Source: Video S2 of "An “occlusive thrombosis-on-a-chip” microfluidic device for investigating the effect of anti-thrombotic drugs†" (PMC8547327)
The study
The authors build microfluidic devices in which human blood flows over a clot-triggering surface, and develop ways to measure thrombus growth and blood flow for testing anti-thrombotic drugs.

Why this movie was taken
It shows the "pressure relief" device, in which one inlet branches into two parallel arms; a companion video shows a single straight channel. A patch of collagen and tissue factor, mimicking a ruptured plaque, is dried onto the glass in one arm, which is the arm filmed. Citrated whole blood from a healthy donor, recalcified just before entry, is pumped through at an initial shear rate of 1000 per second; no drug is described for this experiment. Green: the lipid dye DiOC6, labelling platelets and leukocytes. Magenta: fibrinogen Alexa 546, reporting fibrin. Confocal, 10× objective; each frame represents a 2 min z-stack (19 slices, 5 µm steps), probably shown as a maximum projection. Clock printed, 2 to 30 min. The white bar marks the 500 µm channel width. Flow direction is not stated.

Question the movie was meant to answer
How do the platelet and fibrin signals on the patch change over time in this device, and does material stay in place?

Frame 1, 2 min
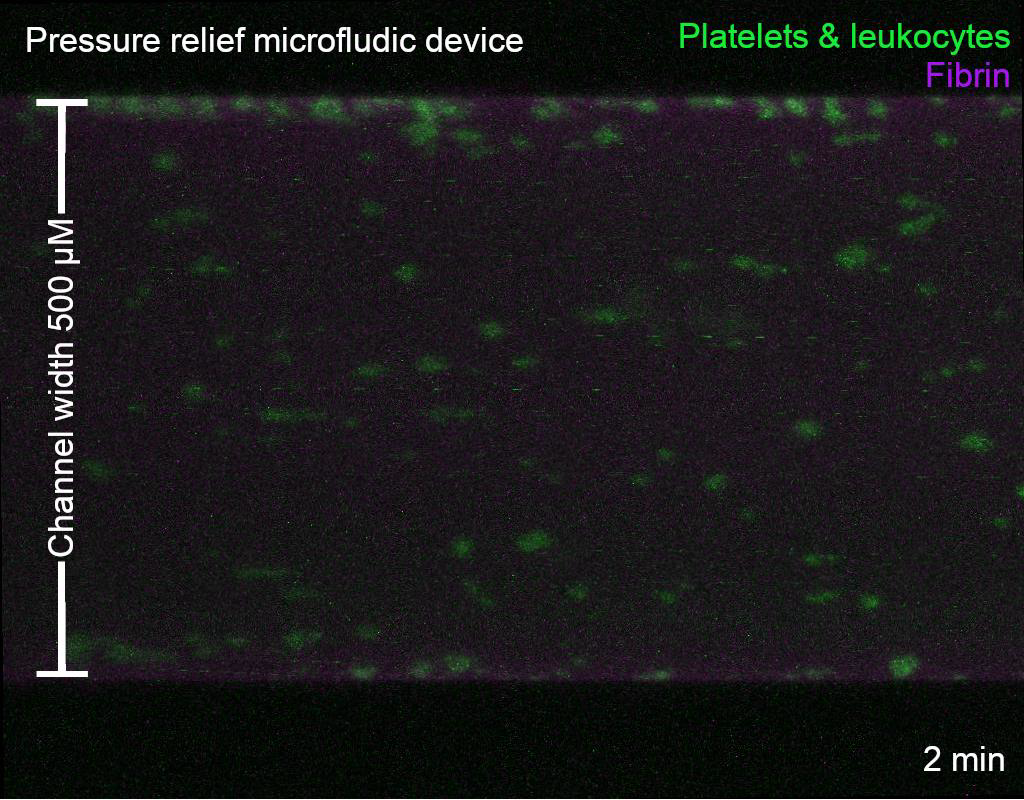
Flowing human blood is meeting a mimic of a ruptured plaque, and haemostasis is only starting on it. In other work at this shear, von Willebrand factor bound to collagen slows platelets through GPIb; collagen then activates them through GPVI, and integrins hold them to the surface and, via fibrinogen, to each other. Tissue factor with factor VIIa starts thrombin generation, which recalcification permits; thrombin activates more platelets and turns fibrinogen into fibrin. The parallel arm should let blood divert as a thrombus narrows this one, somewhat as collateral vessels do, so the clot need not face the rising shear expected when all flow is forced past it. The test is whether platelets and fibrin then accumulate and stay.

At 2 min, DiOC6-labelled cells form scattered, separate patches, many about 15–30 µm across: too large for single platelets, so probably small aggregates, with some leukocytes possible. They are densest along the side walls, particularly one, perhaps because flow is slower there or the patch is uneven. Some are drawn out along the channel, consistent with growth along the flow, while fine dashes are probably cells passing during the scan. Fibrin(ogen) shows only faint haze, strongest near the walls, without fibres, so coagulation has not yet visibly produced a clot.

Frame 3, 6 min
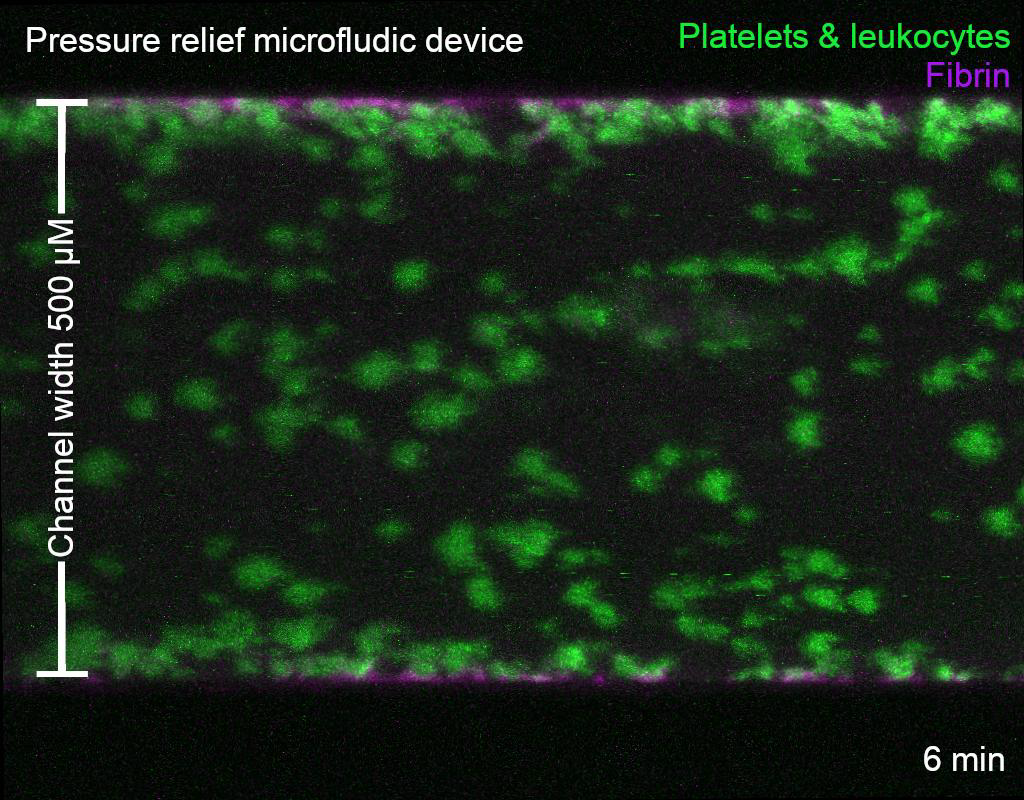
Platelet recruitment now outpaces any loss, and coagulation has become visible at the channel edges. Most DiOC6-labelled aggregates from 2 min are still in place and have enlarged, many to about 30–45 µm, while new ones fill gaps. Neighbours are merging, including a row along the channel that now joins a pair beside it. This fits platelets captured from the blood adding to anchored ones, probably helped by ADP and thromboxane released from activated cells and by fibrinogen bridges between integrins. No large detachment is visible, though small losses between stacks could be missed.

Along both walls the aggregates are becoming bands, thicker on the side favoured from the start. Fibrin lags: traces at 4 min become patchy deposits by 6 min, mostly between platelets and wall, with one short strand among the platelets. Slow flow there probably retains thrombin and fibrin monomer, which faster flow washes from the fibrin-poor central aggregates; uneven tissue factor is an alternative.

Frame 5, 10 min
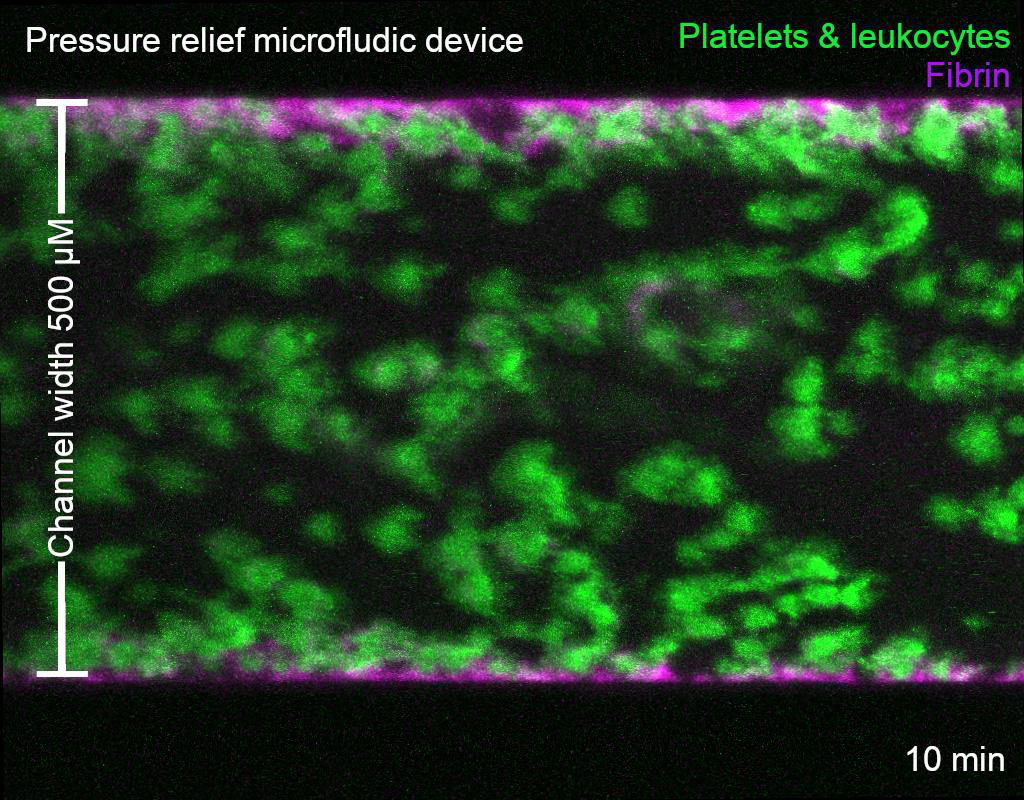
The thrombus has moved from separate platelet clumps toward a connected mass, and coagulation is catching up at its edges. Aggregates keep their positions while spreading into one another: a trio near mid-channel has fused into one mass roughly 90 µm across, a neighbouring pair has joined, and those beside the favoured wall are becoming a patchy mat. Capture of new platelets by activated ones probably drives this. No large aggregate breaks away, but open lanes remain.

Fibrin along both walls has become brighter and almost continuous, and now reaches inward among the wall platelets and into a platelet-poor gap. Thrombin is probably sustained there by tissue factor, activated platelet membranes and slow washout. Fibrin signal is also appearing faintly on some central aggregates, perhaps because larger clumps shelter thrombin, although bound fibrinogen could contribute. A hazy fibrin arc, with platelets, around a dark mid-channel area strengthens gradually; it may mark an irregularity in the patch or locally disturbed flow.

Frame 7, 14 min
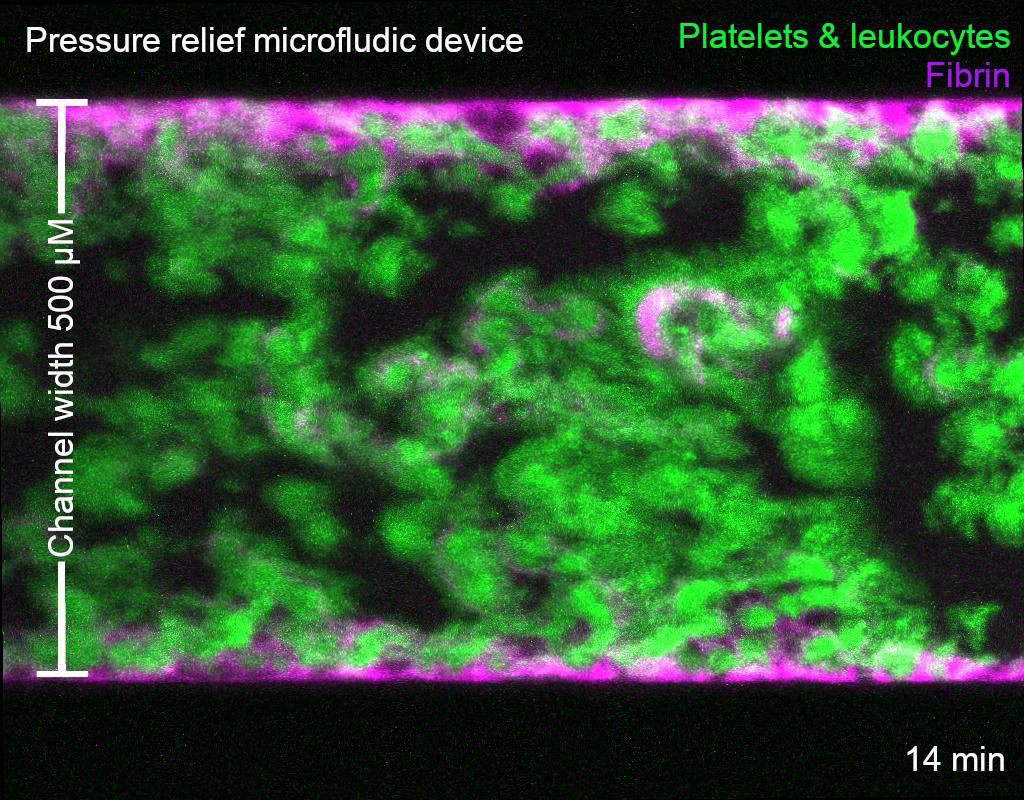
The thrombus shifts sharply from enlarging clumps to filling the spaces between them, and blood in the lanes probably almost stops. Growth is steadier to 12 min; by 14 min DiOC6-labelled cells occupy most of a roughly 300 µm region between mid-channel and the less-favoured wall. The infill is streaky and dimmer than the older aggregates, so probably loosely packed. Dashes left by passing cells, common to 6 min and sparse at 10–12 min, are gone from the open lanes. Slowed flow would retain thrombin and ADP and let cells settle; arriving upstream material could also explain the jump. A projection cannot show occlusion.

Most aggregates stay anchored, but one does not: a loose aggregate roughly 75 µm across, between the two-lobed clump and its neighbour along the channel, leaves its place between 12 and 14 min. It either broke off or was pushed about 30 µm onto that neighbour. A smaller satellite is absorbed as the two-lobed clump grows.

Fibrin thickens along both walls, outlines central clumps, and turns the hazy arc into a bright crescent. The crescent has shifted roughly 5–10 µm along the channel, so it probably belongs to the deforming thrombus, and shows thrombin activity beyond the walls.

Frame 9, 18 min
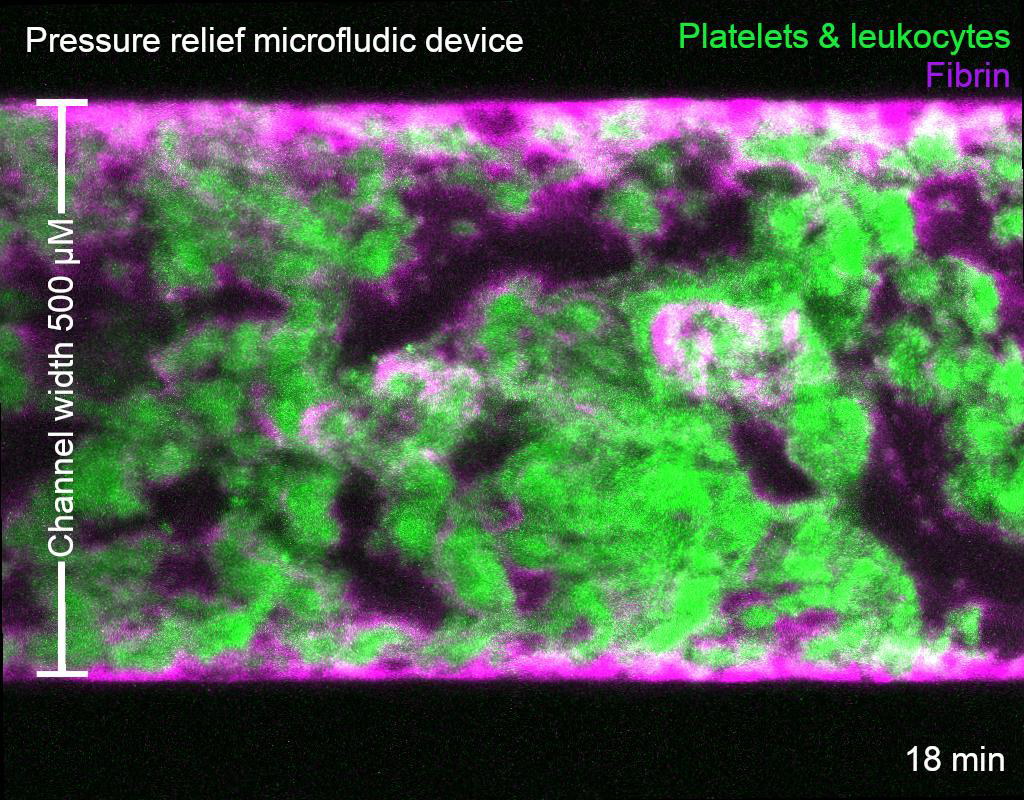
Coagulation now spreads from the walls and clumps into the open lanes, while the platelet mass has stopped growing. At 16 min the lanes still look almost free of fibrin; by 18 min patchy haze and specks fill many of them, and fibrin rims outline neighbouring platelet masses. Blood in the lanes has probably almost stopped: passing-cell dashes are absent, and most small DiOC6-labelled specks there at 18 min sit where they or others sat at 16 min. Thrombin and fibrin monomer would then no longer be washed away; in other collagen/tissue factor channels, less fibrin forms at 1000 per second than at venous shear (PMC6064720).

The loose infill was not a passing cloud of cells. It becomes brighter and sharper-edged by 16 min, leaving a well-defined gap beside the two-lobed clump, then hardly changes to 18 min. Late capture and platelet contraction could both explain this.

No large aggregate is lost. The ring-shaped clump and a few neighbours creep roughly 10 µm along the channel between 14 and 16 min, then stop or slip back 2–3 µm; wall aggregates hold. Drag or contraction could drive this. The fibrin crescent moves with its clump as it becomes a mesh-like ring.

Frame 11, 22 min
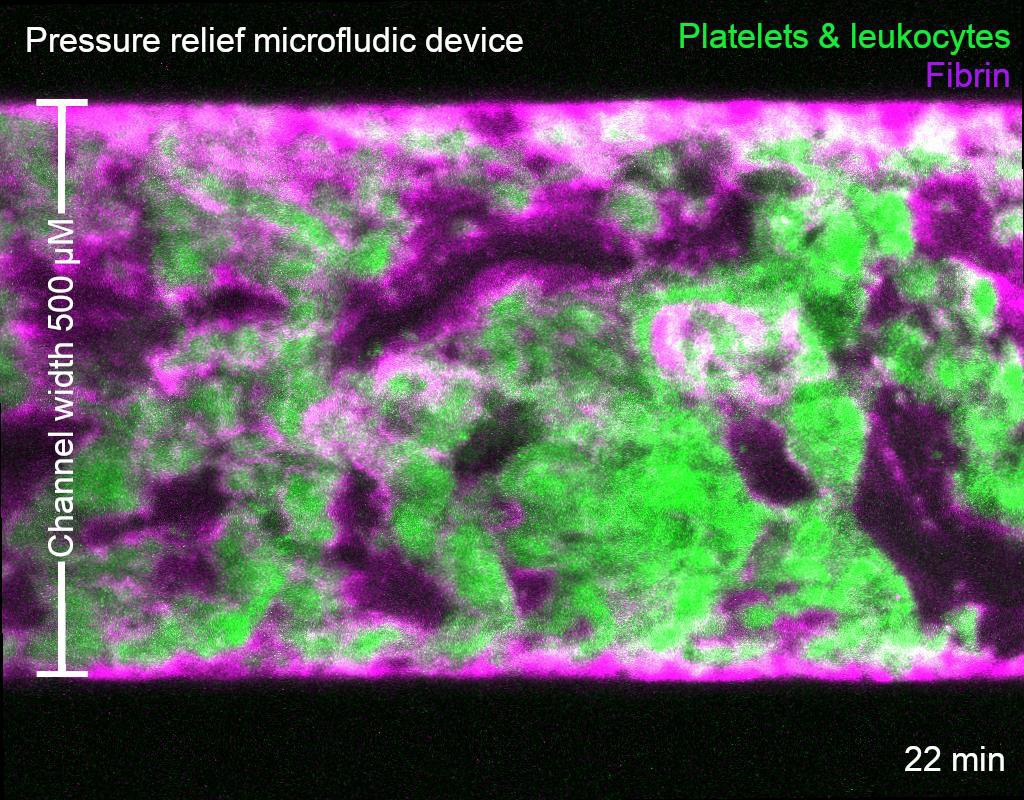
The thrombus has switched from building with platelets to reinforcing with fibrin. Fibrin signal rises strongly over platelet masses and along lane edges from 18 to 20 min, then more slowly to 22 min, especially near the favoured wall and around the mid-channel clumps. The lanes fill as well: their fibrin signal roughly triples from its level in the earlier flowing blood. Trapped labelled plasma alone would probably not become that bright, so fibrin is probably polymerising through still blood as well as on clot surfaces. Specks in the lane beside the two-lobed clump now form a more continuous strand.

Platelet outlines barely change: no large aggregate detaches, lanes keep their shapes, and the earlier creep has stopped. No passing-cell dashes return, and several specks in the lanes hold their places, so little blood is probably moving here. Diversion into the other arm would explain this and would both cut platelet supply and remove drag; fibrin may also be stiffening the clot.

DiOC6 signal stays almost constant as fibrin accumulates, including over fibrin-rich clumps, and the compact mass stays bright. The platelets therefore seem to be retained beneath the fibrin. The paler look of these areas mostly reflects fibrin added over them; slight local dimming could be bleaching.

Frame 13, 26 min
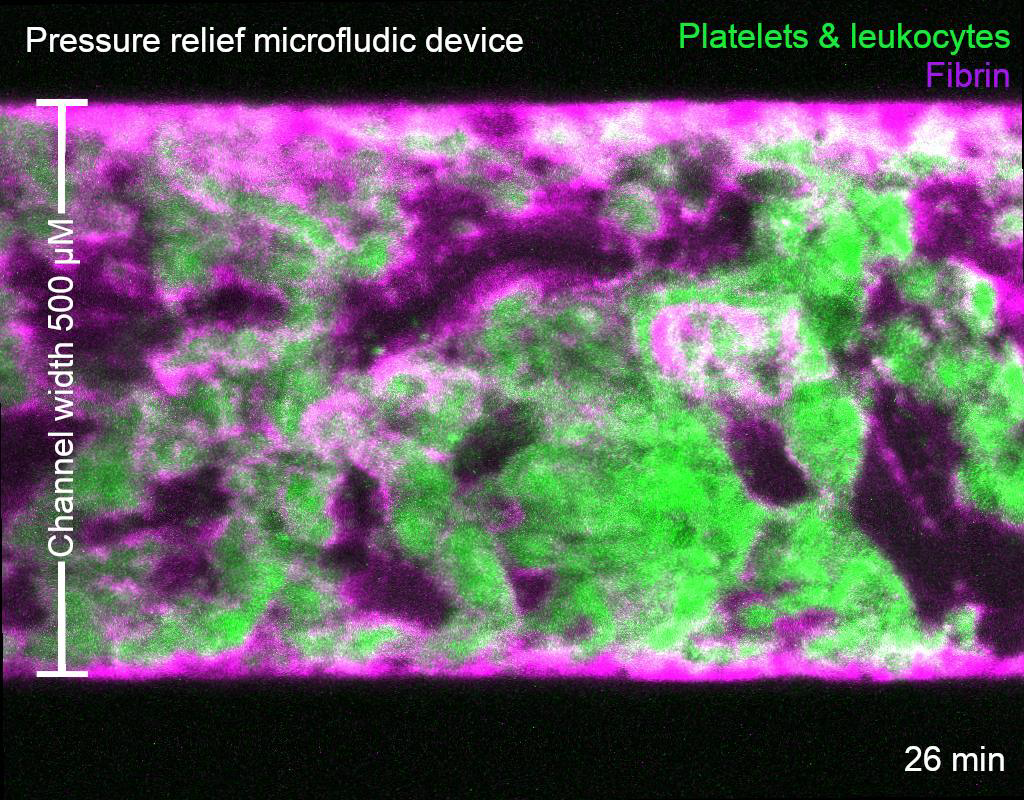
The thrombus has almost reached a plateau: its platelet framework holds in place while fibrin changes only slightly. Platelet masses, the fibrin ring and the gap beside the two-lobed clump keep their positions from 22 to 26 min, and no large piece detaches. Fibrin probably helps bind the aggregates together, but weak drag after diversion into the other arm would also preserve them, so stability alone does not show how strong the clot is.

Platelet addition is now local and small. A dark pocket in the less-favoured half brightens slightly with DiOC6 signal, and a few specks lie at a lane edge beside a fibrin-rich clump, where similar specks were already present at 18–20 min. These are more likely cells shifting in nearly still blood than steady new capture. Fibrin brightens modestly on some clump edges, while the haze in most lanes no longer rises.

The lanes persist but probably carry little blood: labelled cells leave no passing dashes, and several specks remain where they were at 22 min. Unlabelled red cells would not be seen either way. Loss of platelet delivery is the simplest reason for the plateau, although fading responsiveness of the clot surface is possible.

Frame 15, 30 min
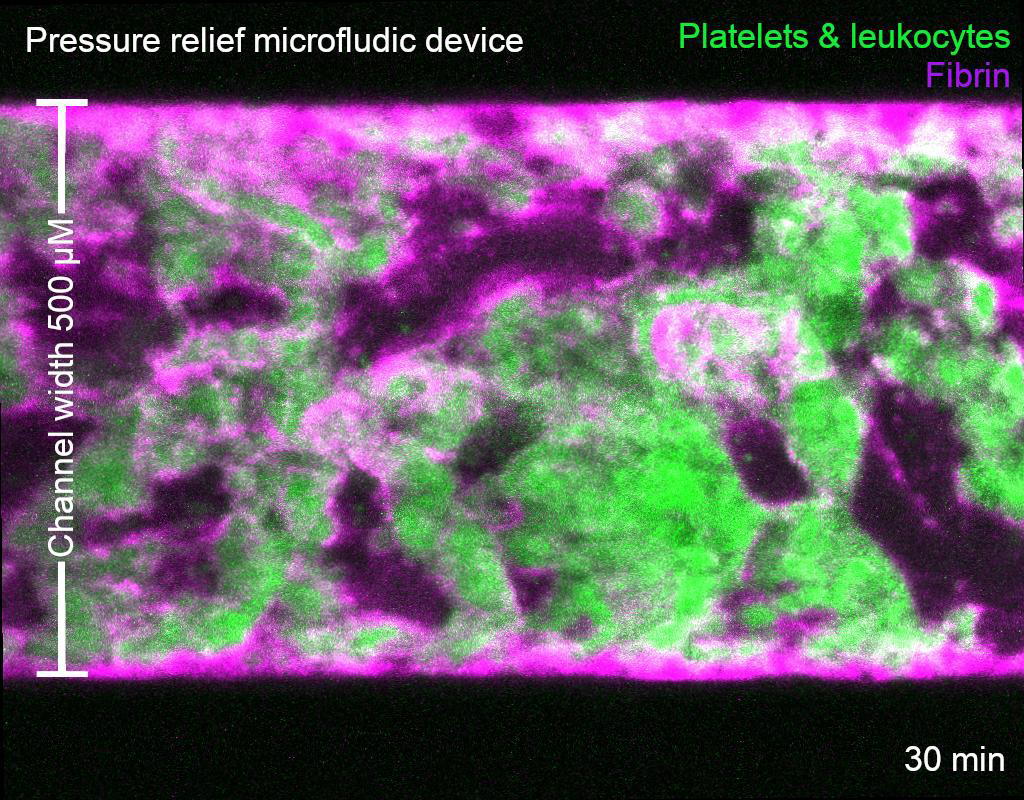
The thrombus has reached a near-plateau, with platelet capture and loss both too small to alter its framework. From 26 to 30 min the compact platelet mass, two-lobed clump, wall bands and main lanes stay in place. The fibrin ring and the strand in the lane also persist, and the lanes still show no passing cells, so the network is probably under little drag. Fibrin brightens slightly on the ring and neighbouring clumps, but the haze in most lanes stays level. Deposition may be nearly spent where still plasma is not renewed.

One local exception appears by 28 min and persists: beside the favoured wall, next to a bright platelet clump, fibrin signal drops by about a third across an area roughly 90 by 75 µm, leaving a sharper dark gap. DiOC6 signal falls only slightly there. Contraction, a small detachment or brief local flow could have opened it; fibrinolysis is possible but untested.

Overall, platelets built the scaffold first, fibrin reinforced it later, and most material stayed. Diversion into the other arm probably limited both drag and platelet supply, but this movie alone cannot prove that.

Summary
Platelets build an adhesive scaffold, and coagulation then reinforces it with fibrin. At 2 min, DiOC6-labelled cells, probably mostly platelets, form scattered small aggregates, densest along one wall. By 6–10 min most have enlarged in place and merged, while fibrin forms nearly continuous bands along both walls, where slow flow probably retains thrombin. Between 12 and 14 min looser cells fill much of the space between clumps in one half of the channel, and by 16 min this infill has consolidated. Passing cells, seen as dashes early on, are gone from the lanes by 14 min, and specks hold their places from 16 min, so blood in the visible lanes has probably almost stopped. A few central aggregates creep about 10 µm along the channel to 16 min, then stop. Fibrin spreads through the lanes and over clumps mainly from 16 to 20 min. The thrombus then nears a plateau to 30 min, with only local changes. Diversion of blood into the other arm probably limits both drag and platelet delivery, although exhausted reagents or a less reactive clot surface could contribute.

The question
The movie answers this largely. Platelet coverage rises steeply from 2 to 16 min, then changes little; fibrin lags, rises from 6 min and fastest from 16 to 20 min, then nearly levels off. Most material stays: the compact mass, two-lobed clump, fibrin ring and main lanes persist from 18 to 30 min. The exceptions are an aggregate roughly 75 µm across, lost or pushed onto its neighbour between 12 and 14 min, and a gap opening beside the favoured wall by 28 min. In the companion straight channel, platelets cover about 90% of the view by 24–26 min; by 28 min about 5% remains covered and passing cells have returned, so the thrombus was largely swept away. That contrast fits pressure relief protecting the clot, but it rests on one movie of each device without flow readings. Losses between stacks could be missed, and saturated signal at the walls may hide late fibrin growth.

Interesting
1. Platelet infill rises sharply between 12 and 16 min, as passing cells disappear from the lanes. Slowed flow may retain agonists and cells, or the infill may itself block the arm; upstream aggregates could also have arrived. Confidence: high for the infill, moderate for near-arrest of flow, low on cause. Test: faster imaging with flow tracking in both arms, with and without P2Y12 or thrombin inhibition.

2. Fibrin concentrates on some central clumps, including the ring, while the neighbouring compact mass stays fibrin-poor and bright with DiOC6. DiOC6 hardly fades where fibrin builds up, so platelet loss does not explain the pattern. Local thrombin, procoagulant platelets or limited fibrinogen penetration into tight masses could. Confidence: high for the pattern, low for the explanation. Test: annexin V, P-selectin and a mitochondrial-potential dye, plus single optical sections.

3. Fibrin fills the lanes only after passing cells have vanished, and in the straight channel, where cells are still passing at 22 min, the lanes stay fibrin-poor. Loss of washout may be what lets coagulation spread; in other collagen/tissue factor channels, fibrin forms less at 1000 per second than at venous shear (PMC6064720). Central creep also ends by 16–18 min, as lane fibrin is only starting, which suits falling drag at least as well as fibrin stiffening. Confidence: moderate for the order, low for cause. Test: restore flow in this arm at 16 min, with and without GPRP to block fibrin polymerisation.

